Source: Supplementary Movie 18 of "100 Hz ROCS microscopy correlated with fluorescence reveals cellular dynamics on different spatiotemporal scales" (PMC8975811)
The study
The authors use ROCS, a label-free microscopy in which a laser beam circles the sample once per 10 ms image and the light scattered back by cell structures is recorded, to film fast events in several living cell types.

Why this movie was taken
It is part of the mast cell section. Cultured mouse peritoneal mast cells were coated with anti-DNP IgE and stimulated with DNP-HSA to trigger degranulation; the paper gives both 10 s and about 1 min as the delay before recording. Illumination is evanescent (TIR), so only the cell region next to the coverslip is seen. Single panel, no fluorescence. It does not show the cell directly: images are differences between subsequent ROCS images, combined as a growing minimum projection, so each pixel keeps its strongest drop so far and dark marks stay once made. Darker means a stronger drop in scattered light; the grey scaling is not stated. About 10 ms per frame; printed clock 0.00 to 1.48 s. No scale bar.

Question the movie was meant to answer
Where and when does scattering drop near the lower surface of a stimulated mast cell, and what shapes do these areas have?

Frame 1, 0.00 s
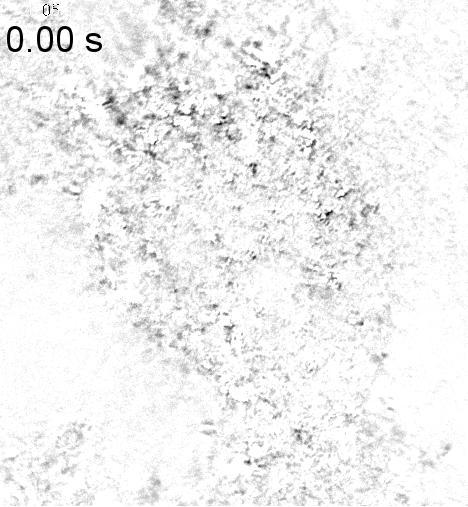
A peritoneal mast cell rests on the coverslip, packed with secretory granules whose dense core of proteoglycan, histamine and proteases should scatter light strongly. Its IgE sits in FcεRI receptors. In mast cells generally, multivalent antigen such as DNP-HSA crosslinks these receptors, and Syk and PLCγ signalling then raises cytosolic calcium, so SNARE proteins fuse granules with the plasma membrane or with each other. Water and ions enter the opened granule, and its core swells, disperses or leaves. That should lower local scattering, so this recording asks where and when such losses occur in the thin layer beside the glass, and what outlines they have.

Right now the cell shows only fine, scattered drops, spread across a broad region and densest in its upper part, while the flanking areas stay almost blank. Part of this is probably a tiny shift of the whole sample, since the marks tend to lie on one side of bright bodies, most clearly in the right half; thermal and motor-driven jitter of granules, cortex and membrane could supply the rest. None forms a compact, granule-like patch that would argue for release.

The cell has already met antigen. A second, partly erased clock in the source images starts at 20.0 s, probably the time since stimulation. It advances 50 ms per frame where the printed clock advances 10 ms, so the true step between images is uncertain.

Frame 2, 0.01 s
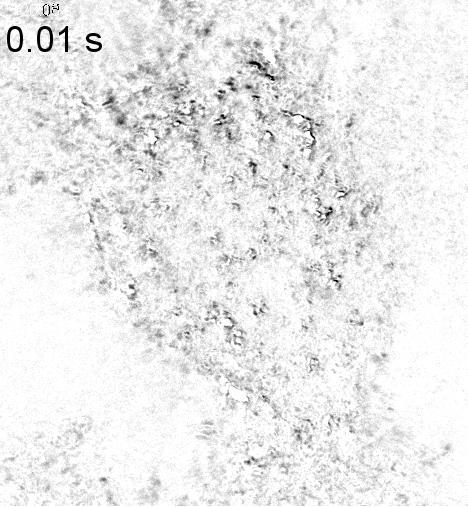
The whole sample has probably shifted slightly between these two images, because the new scattering losses lie on the same side of bright bodies in every part of the mast cell and, more weakly, in the neighbouring cell below. In the upper part of the cell, a thin bent line joins spots that were only faintly marked before and wraps around very bright patches that show no loss. A short, thick streak has strengthened above it, and small one-sided arcs now dot the interior.

A strongly scattering body that moves slightly dims along the side it leaves, giving a crescent, whereas a granule that discharged its core should dim across its whole area. The shared direction, down and slightly to the left, fits vibration of the stage or sample better than granules nudged one by one or actomyosin pulling the cortex, which should act locally. Some separate granule or membrane motion could hide beneath it. A fainter broken line down the left flank probably traces the bright contact margin as it moves. Release is not shown, and these arcs should not be counted as the first opening of fusion pores.

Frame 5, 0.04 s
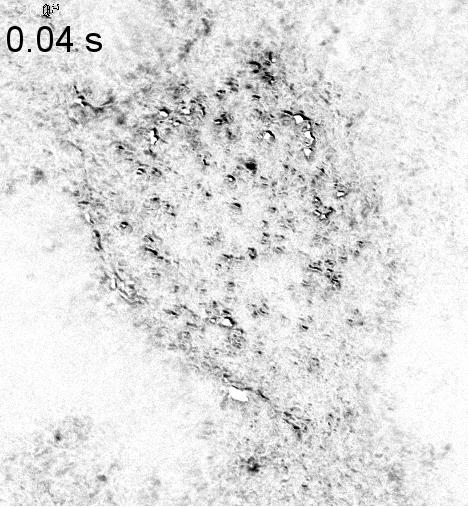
One body in the upper-central cell loses scattering across its area, the first change here that looks superficially like granule discharge. At 0.03 s a small older mark there fills into a compact dark patch in one frame step, and a looser patch darkens near the lower end, beyond the cell's margin. Neither is good evidence for release. In a companion recording of this same cell, the upper-central body fluctuates and then fades only gradually, and the lower patch keeps its brightness. A granule or membrane fold bobbing in the evanescent field would do this, and the growing minimum keeps its strongest drop as a lasting mark.

The 0.04 s step is different. Short arcs appear together throughout the cell, mostly along the same upper-right side of bodies that otherwise lost little, and the left and lower margins sharpen too. The neighbouring cell below shows the same pattern. That points to a tiny common shift downward and slightly left, in the same direction as at 0.01 s, so the sample or stage is probably vibrating. These arcs are weak evidence for fusion.

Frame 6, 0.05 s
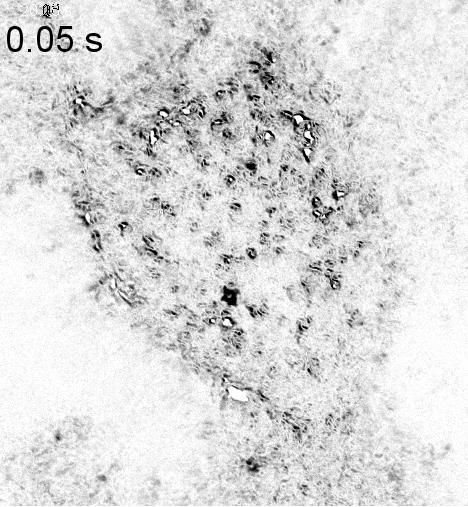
A second body, in the lower-central cell, has lost scattering across almost its whole area in one frame step, and this is the strongest candidate for granule discharge so far. Almost nothing was marked there at 0.04 s. Now a compact, ragged dark patch fills the site, with a tiny paler spot inside, while close neighbours show only thin outlines. A shared movement could not empty one body so selectively. In the companion recording of this cell the site dims abruptly and stays dim, so the loss is not a flicker. Probably a fusion pore opened and the core hydrated or left, although a granule that moved away from the glass and stayed away would look the same.

Elsewhere, many one-sided arcs gain marks on another side and close into small rings. The whole sample has shifted again, this time mainly to the right rather than straight back along the previous path, so these rings need not be fusing granules. Several of the pure white centres are bodies bright enough to saturate the image, which would hide any loss in them. The earlier upper-central patch has barely grown.

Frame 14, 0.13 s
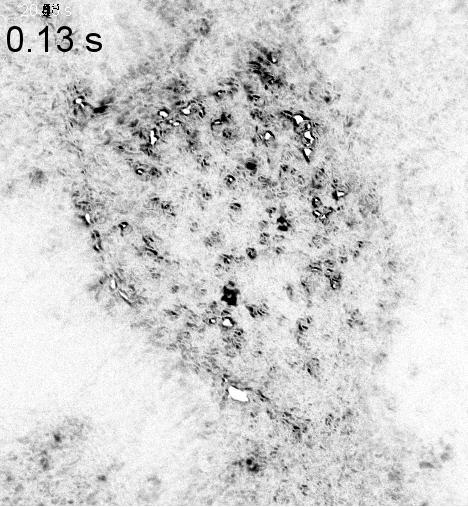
A third body, right of the cell's centre, has lost scattering in one frame step, adding another candidate for granule discharge. Only faint marks lay there through 0.12 s; at 0.13 s a ragged dark patch of two or three joined lobes fills the site. In the companion recording the same site dims abruptly and stays dim, which argues against a brief jolt. The lobes could be one core breaking up unevenly as water enters, adjacent granules fusing together, or interference within one granule's image. The strong losses so far are separated in place and time, as expected if each granule fuses on its own. The lower-central patch has barely grown, so its strongest loss was brief.

The cell's upper-left region behaves differently. An elongated streak thickens by 0.08 s, and diffuse losses then spread over the upper cell, mainly in one step at 0.10 s. The companion recording shows no lasting dimming at these marks, so this is probably a membrane fold or cortex moving over the glass. Most arcs elsewhere hardly change, so the strong whole-sample shifts of 0.04 and 0.05 s did not return.

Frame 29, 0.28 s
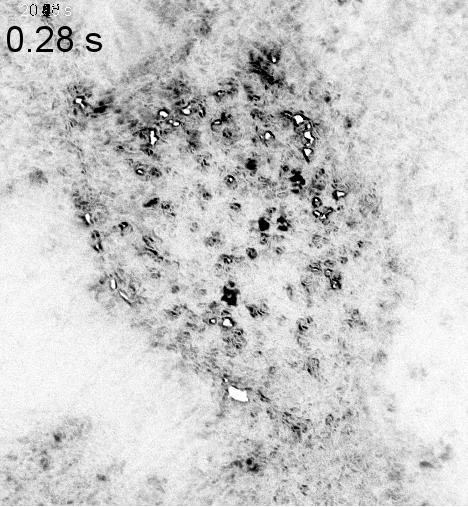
Scattering losses are now recurring at new sites, as expected if the stimulated mast cell is discharging granules one after another. At 0.21 s the body immediately left of the two-lobed candidate from 0.13 s darkens across its whole area, while that older patch hardly changes. At 0.25 s another body, nearer the cell's upper right, acquires a larger patch of several joined lobes.

The close pair, about 0.08 s apart on the printed clock, could reflect compound exocytosis, in which a deeper granule fuses with one already open to the outside; mast cells are known for this. Two independent fusions, or one discharge displacing its neighbour, would look the same, and no connection between the granules is visible.

Left of centre, a small mark at 0.18 s lengthens obliquely by 0.19 s. Its streak shape suggests motion, but in the companion recording this bright body falls to less than half its brightness within about a second and stays dim. A granule emptying in stages is therefore as good a reading as one sliding away from the glass. Diffuse loss beyond the upper-left border also deepens along a straight edge, probably membrane or cortex moving.

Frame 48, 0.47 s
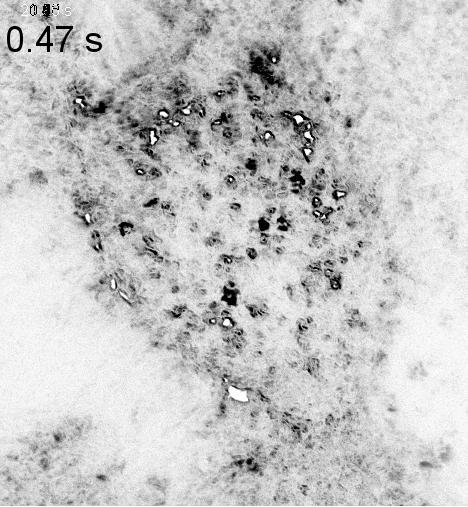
A body near the mast cell's left flank dims along its upper rim, but it is a weak candidate for discharge. Only a faint arc lay there through 0.38 s; at 0.41 s it becomes a thick, dark arch around a paler centre, then barely changes. Unlike the filled patches, this loss spares the middle of the body. Faint losses also appear over the upper cell in the same step, so a small wider movement accompanied it. In the companion recording of this cell the site shows no abrupt lasting dimming, only a slow fade within its fluctuations. A granule jolted toward its open side therefore fits better than a core dissolving unevenly after a pore opened, though a small partial loss cannot be excluded.

A smaller patch nearer the lower-left margin also deepens modestly at about 0.35 s, again without a lasting drop in the companion recording. The earlier dark bodies and the upper-left border change little. The cell has therefore added no filled, granule-like loss since 0.25 s, although events this few could cluster by chance, and the growing minimum hides weaker repeat losses at marked sites.

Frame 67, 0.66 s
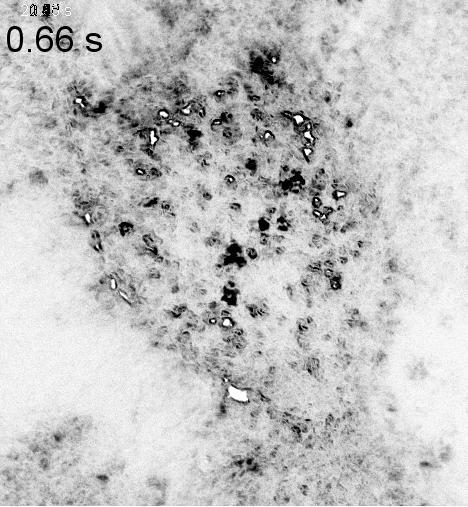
The stimulated mast cell has resumed abrupt, local losses, so the lull I noted after 0.28 s was a gap between events rather than a decline. At 0.51 s a small body near the right flank darkens. At 0.55 s a faintly marked body toward the upper left follows, and at 0.56 s a body at the cell's centre, almost unmarked before, loses scattering across a filled, many-lobed patch, the largest of the granule-like ones so far. Intervening neighbours hardly changed, so a whole-sample shift is unlikely; independent granule discharges probably fell close together. In the companion recording all three sites dim abruptly and stay dim, which argues against jolts.

At 0.61 s the lobed upper-right patch from 0.25 s extends toward the cell's centre, then stays the same; this loss also lasts. The central patch likewise lies just above the site that dimmed at 0.05 s. New losses beside old ones, now at three places, would be expected from compound exocytosis. Dense granule packing could also produce such neighbours by chance, and an emptied granule could displace the one beside it.

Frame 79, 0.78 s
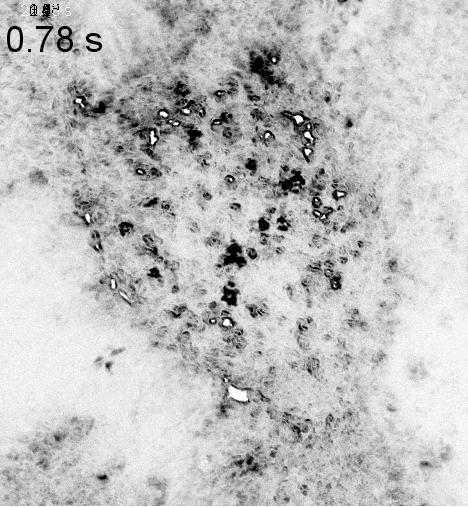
The mast cell loses scattering at one more granule-sized body, near its lower-left flank, making this the next candidate for discharge. Only a faint outline lay there through 0.70 s; by 0.72 s a compact, ragged dark patch fills the site and then stays the same. No earlier strong patch touches it, so an independent fusion is likelier here than compound exocytosis, though a lift from the glass would look alike. A body near the upper-left border also darkens modestly, while the central and upper-right patches hardly change.

Just beyond the lower-left margin, where almost nothing had been marked, three small marks appear in turn: a faint streak by 0.68 s, a second farther out by 0.72 s, and a darker one beside the second by 0.76 s. This is probably one small particle wandering in and out of the evanescent field, each mark a place it left. It could be an expelled granule core or vesicle, but no path leads back to a discharged site, so debris or a moving filopodium is equally possible.

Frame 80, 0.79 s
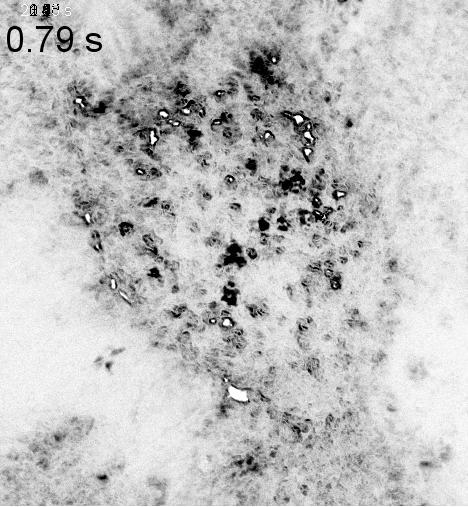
The mast cell has lost scattering from two adjoining sites right of its centre in one frame step, another candidate for granule discharge. Where almost nothing was marked at 0.78 s, several dark lobes now surround a paler middle, and the bright-centred pair just beside them darkens too, its white cores shrinking to slivers. Distant bodies stay the same, so this is a local event. In the companion recording the main site dims abruptly and stays dim, as a lost or hydrated core would.

The new lobes lie beside the two-lobed patch from 0.13 s, extending that earlier pair into a row of three. This would suit compound exocytosis, although the gap of 0.66 s on the printed clock and dense packing also allow independent fusions. One granule swelling as its matrix hydrates could instead have shoved the neighbouring pair, dimming both at once.

The shrinking white cores support my suspicion that they were saturated rather than stable. Fine stippling trailing toward the lower right is probably coherent interference, so individual lobes need not be separate granules.

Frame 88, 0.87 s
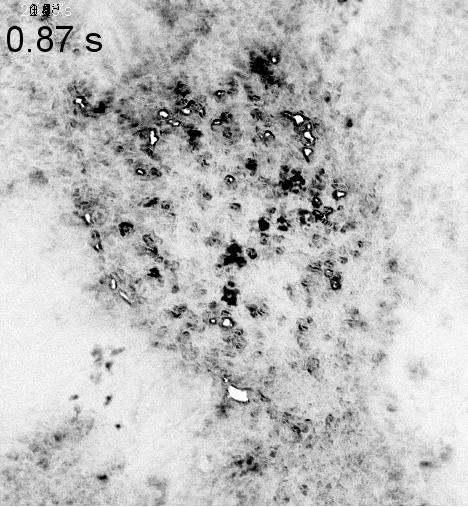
Something small is moving through the fluid beside the mast cell, while the cell's basal layer is almost quiet. Beyond the lower-left margin, soft patches join the earlier marks by 0.82 s. Compact marks then appear one after another: one farther out at 0.83 s, one back toward the cell at 0.85 s, and one farther down at 0.87 s. The zigzag and the blank gaps suggest a particle diffusing in and out of the evanescent field, and argue against the moving filopodium I left open, which should leave a connected trace.

Several hops reach about a tenth of the cell's width between successive images. That is very far for one visible particle in 10 ms, so either the step is longer, as the older 50 ms clock suggests, or several particles pass through. They could be released vesicles or core fragments, but the marks do not lead back to any candidate fusion site, so debris remains possible.

Inside the cell, only the adjoining sites right of centre deepen slightly, their bright slivers shrinking further, so most of that loss was over in one frame step. No new granule-sized body empties, but this interval is shorter than earlier gaps and does not show that secretion is slowing.

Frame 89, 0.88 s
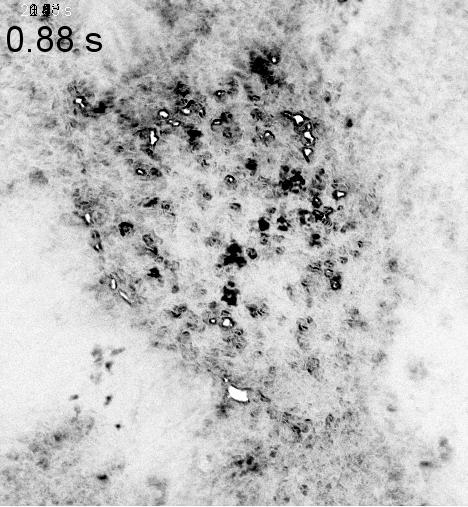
The mast cell loses scattering from another granule-sized body in one frame step, right of centre and a short way below the adjoining sites that dimmed at 0.79 s. Only faint arcs lay there at 0.87 s; now a compact upper lobe and a broader, ragged lower lobe are dark, while the small ringed bodies around them hardly change. Such selective loss argues against a whole-sample shift. In the companion recording the site falls to about half its brightness and stays there, which fits a fusion pore opening and the core hydrating or leaving better than a passing jolt, though a lasting lift from the glass remains possible. The site lies near the 0.79 s losses but a paler strip separates them, so it adds little to the case for compound exocytosis.

A ringed body farther down darkens slightly along its upper edge, more like a small displacement than discharge. Outside the lower-right margin, a soft mark deepens, probably another particle or a neighbouring structure moving. The particle marks at lower left gain nothing new.

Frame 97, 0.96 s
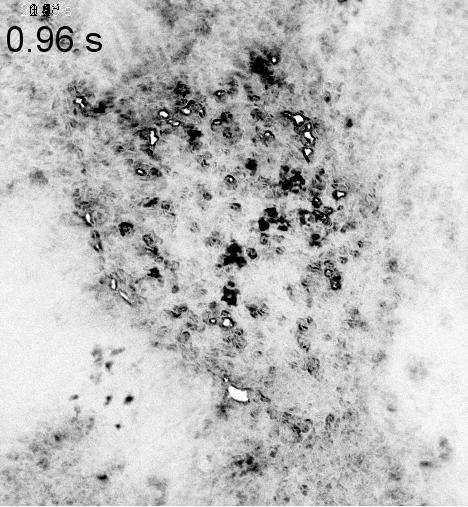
The mast cell loses scattering at one more granule-sized body just right of its centre, and this one adjoins the close pair that dimmed at 0.13 and 0.21 s. Only faint marks lay above and between those two sites at 0.88 s. At 0.89 s a compact dark lobe fills the upper gap and merges with the left-hand patch, then barely changes. In the companion recording the site falls to about half its brightness and does not recover. A fusion pore opening and the core hydrating or leaving would fit this abrupt, confined, lasting loss.

Its position makes this cluster a better candidate for compound exocytosis, in which a granule fuses with one already open. The delay of 0.68 s on the printed clock, or 3.4 s on the older one, shows no direct link, however, and an emptied granule relaxing could have shoved its neighbour.

By 0.95 s a thin arc toward the lower right darkens along one edge without a lasting loss in the companion recording, more like a small displacement than discharge. Outside the lower-left margin, a dark, compact mark appears by 0.92 s, nearer the cell than its neighbours, consistent with a particle still diffusing there.

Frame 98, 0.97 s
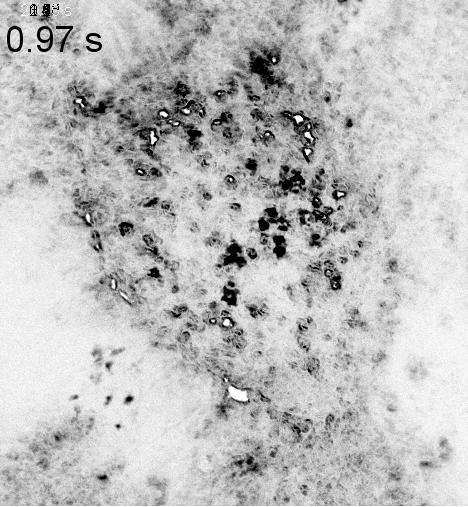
The mast cell loses scattering at another granule-sized site in one frame step, right of centre and just below the cluster that last gained a lobe at 0.89 s. Only faint outlines lay there at 0.96 s; now two compact, stacked lobes are dark and nearly touching. The ringed body immediately to their left barely changes, which argues against a shared shift. In the companion recording the site falls to about half its brightness and stays dim, so a fusion pore opening and the core hydrating or leaving fits better than a passing jolt; a lasting lift from the glass remains possible.

The paired lobes could be two granules discharging together, or one core whose interference pattern splits the loss. A pale strip still separates them from the older cluster, so compound exocytosis gains little direct support. Losses do keep recurring in this part of the cell, though. One guess is that local calcium or a loosened cortex favours fusion here; closely packed granules close to the glass would also explain it.

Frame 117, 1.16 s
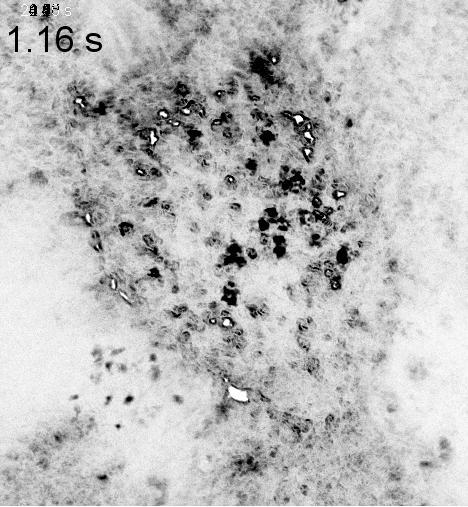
The mast cell loses scattering from two well-separated granule-sized bodies between 0.97 and 1.00 s, both candidates for discharge. Toward the upper right, a ringed body with a bright centre becomes a filled, lobed patch. Near the right flank, an almost unmarked site becomes a compact, smooth-edged oval. Ringed neighbours just below the oval barely change, so a whole-sample shift is unlikely. Two fusion pores opening independently would fit, with each core hydrating or leaving, although jolts or lifts from the glass remain possible. Neither patch merges with an earlier one, so neither supports compound exocytosis. The oval's single outline suggests one granule emptying as a unit.

From 1.00 to 1.16 s the basal layer adds no other strong loss, a gap too short to show that secretion is slowing.

Outside the lower-left margin, soft marks appear nearer the cell by 1.03 and 1.06 s, then one farther down by 1.10 s. This hopping still suits a diffusing particle, or several, of unknown origin.

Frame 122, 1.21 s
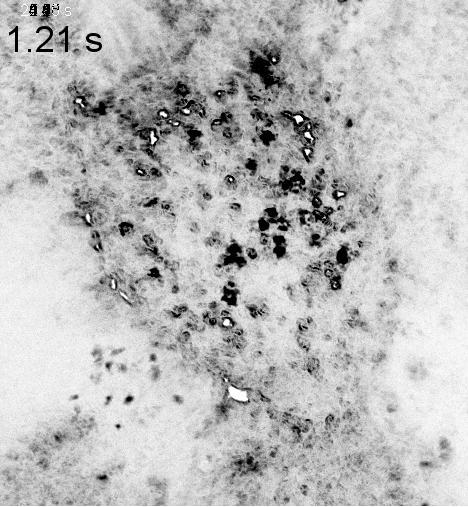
The mast cell's basal layer stays nearly quiet, with one small exception in the lower-central region, where a ringed body below the patch from 0.05 s loses more scattering. Its bright centre fades and the area just above it darkens by about 1.19 s, while the larger bright-centred body immediately beside it keeps its core. So selective a loss argues against a whole-sample shift. In the companion recording the body dims by only about a tenth at this moment, and the mark is a ringed outline rather than a filled patch, so a small granule displacement or partial core loss is more likely than full discharge.

The earlier candidate sites hardly grow, consistent with each having had a brief, strongest loss, although weaker repeat losses would be hidden. No new strong, filled patch has appeared since 1.00 s. This gap of about 0.2 s is shorter than the one between the filled patches of 0.25 and 0.51 s, so it does not show that secretion is ending. The particle marks outside the lower-left margin also gain nothing clear.

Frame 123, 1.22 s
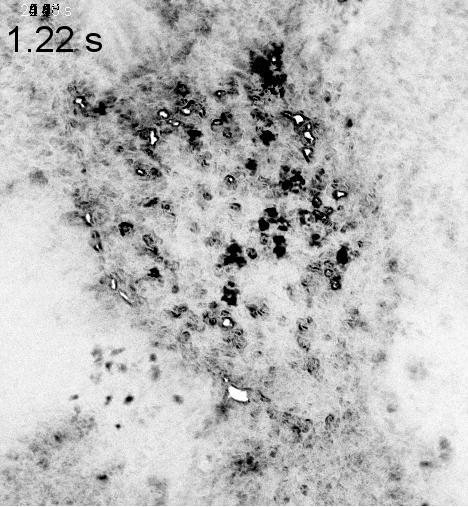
The mast cell abruptly loses scattering at its upper edge in one frame step, ending the pause since 1.00 s. A patch already dark there at 1.21 s now spreads along its right side and downward in several merged lobes, swallowing the outline of a small ringed body whose bright centre shrinks to a speck. Bodies farther down hardly change, so a whole-sample shift is unlikely.

The dark area probably mixes two processes. In the companion recording only the middle part, around the ringed body, loses about a quarter of its brightness abruptly and stays dim, as a single granule discharge would. The parts above and below it show no such step, so their marks record a brief fluctuation. One granule opening and shoving the membrane or its neighbours would fit, as would a fold or ruffle at the edge flickering over the glass. Several granules discharging together are less likely, and the broad outline should not be read as the size of one opened compartment. The fine arcs just below the patch are probably interference or slight displacement rather than separate discharges.

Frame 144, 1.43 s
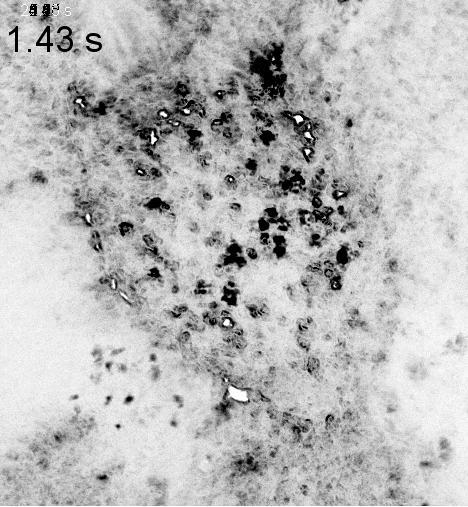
The mast cell keeps losing scattering at separate granule-sized sites, so candidate discharges continue late into the recording. Left of centre, the oblique streak from 0.19 s gains a filled, dark cap at 1.28 s. At 1.30 s a barely marked site just left of the lower-central patch from 0.05 s acquires several small, bar-like lobes. At 1.36 s a small spot near the right flank darkens below a white centre that shrinks. All three sites dim abruptly and stay dim in the companion recording, which fits core hydration or loss after a pore opens. The bars are therefore more likely interference within one emptied body than a passing displacement.

At 1.37 s the ringed body beside the stacked lobes from 0.97 s darkens in its upper part. It had withstood its neighbour's loss by 0.4 s on the printed clock, and it dims only slightly in the companion recording, so a nudge or partial loss is as likely as delayed compound exocytosis.

The broad upper-edge patch barely grows, so its loss was brief. Outside the lower-left margin, other marks appear, consistent with a diffusing particle.

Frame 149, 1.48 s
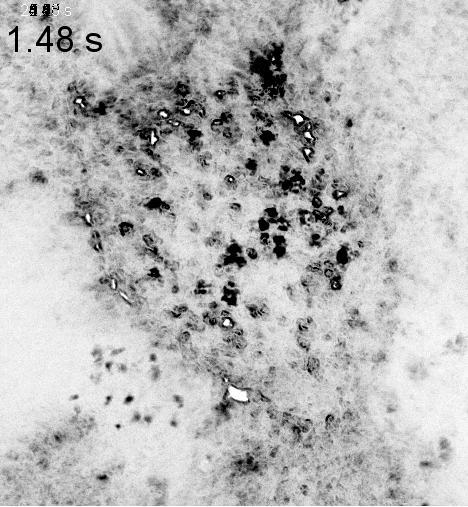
The mast cell's basal layer stays quiet over these last five frame steps: no granule-sized body newly loses scattering, and the sites marked by 1.43 s hardly change. The interval is shorter than earlier pauses, so it does not show that secretion has ended.

The only clear activity is outside the lower-left margin, where a soft mark appears at 1.46 s and a second follows beside it at 1.47 s, slightly nearer the cell. Each mark is a place something has just left, so one particle probably made two short steps near the glass and then moved away or paused. That supports diffusion, but its origin remains unknown.

Over the whole recording, strong losses were mostly single-step, filled or lobed, and scattered. This pattern fits granules discharging individually, with compound exocytosis possible where patches join. The companion recording of this cell adds that most of these sites stay dim, and that its fluorescent label, not named there, also falls at several of them. Both argue for granules losing their contents rather than flickering, but a granule that moved away from the glass for good would lower both signals too.

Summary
A stimulated mast cell releases mediators when FcεRI signalling raises calcium and SNARE proteins fuse its granules with the plasma membrane or with each other. An opened granule takes up water and its core swells or leaves, which should lower scattering. Up to 0.05 s most marks came from small whole-sample shifts, which outlined many bodies. Selective losses at granule-sized sites began at 0.05 s and recurred at 0.13, 0.18, 0.21, 0.25, 0.51, 0.55, 0.56, 0.61, 0.71, 0.79, 0.88, 0.89, 0.97, 0.98, 1.00, 1.28, 1.30 and 1.36 s. Most filled in one frame step and then barely grew, while neighbours hardly changed. A companion recording of the same cell shows these sites staying dim for at least 15 s, so I read them as probable separate granule discharges, some perhaps compound. The broad upper-edge loss at 1.22 s probably contains one such site within a passing fluctuation. From about 0.68 s, something small also moved outside the lower-left margin. The last five frame steps were quiet inside the cell.

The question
The movie answers where well, when only on a relative scale, shape partly, and cause not at all. Lasting drops occurred at about 20 scattered sites across the basal layer, many of them right of centre. They came irregularly between 0.05 and 1.36 s on the printed clock (compare 0.28, 0.79, 1.16 and 1.48 s). An older clock in the source images runs from 20.0 to 27.4 s over the same frames, and the companion movie agrees with it, so steps may be 50 ms and the rate nearer three sites per second. Most areas are compact, ragged and lobed; one at 0.98 s is a smooth oval. Some marks, such as the arch at 0.41 s and the patch at 0.03 s, show no lasting step in the companion movie and are probably movements. Interference and merging of successive losses blur true outlines, and saturated bodies hide their own losses. The unstated grey scaling prevents measuring drop size. Granule fusion fits best, but a lasting move away from the glass remains possible at every site.

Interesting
First, several losses adjoined older ones, such as the cluster right of centre at 0.13, 0.21 and 0.89 s. Sequential compound exocytosis, in which one granule fuses through another already open, is well described in mast cells (PMC6442490). Here, however, the sites lie no closer together than a random choice among mapped bright spots, and successive losses show no preference for earlier sites, although that test is coarse. My confidence is low. An extracellular fluid dye entering granules in sequence would test it.

Second, most losses were complete in one frame step and did not recover. This could be pore opening and core hydration or loss, or a granule leaving the evanescent field. I am confident that they are abrupt and lasting, but not whether they take 10 or 50 ms. In the companion movie the unnamed fluorescent label also fell at several of these sites, as expected if granule contents left, but leaving the field would lower it too. Raw full-rate ROCS traces aligned to a pH-sensitive granule reporter would separate these.

Third, marks outside the lower-left margin appeared in hops, suggesting a diffusing particle or several. These could be released core fragments or vesicles, but no path leads back to the cell, so my confidence in that origin is low. Tracking avidin-labelled cores, with unstimulated cells as controls, would test it.

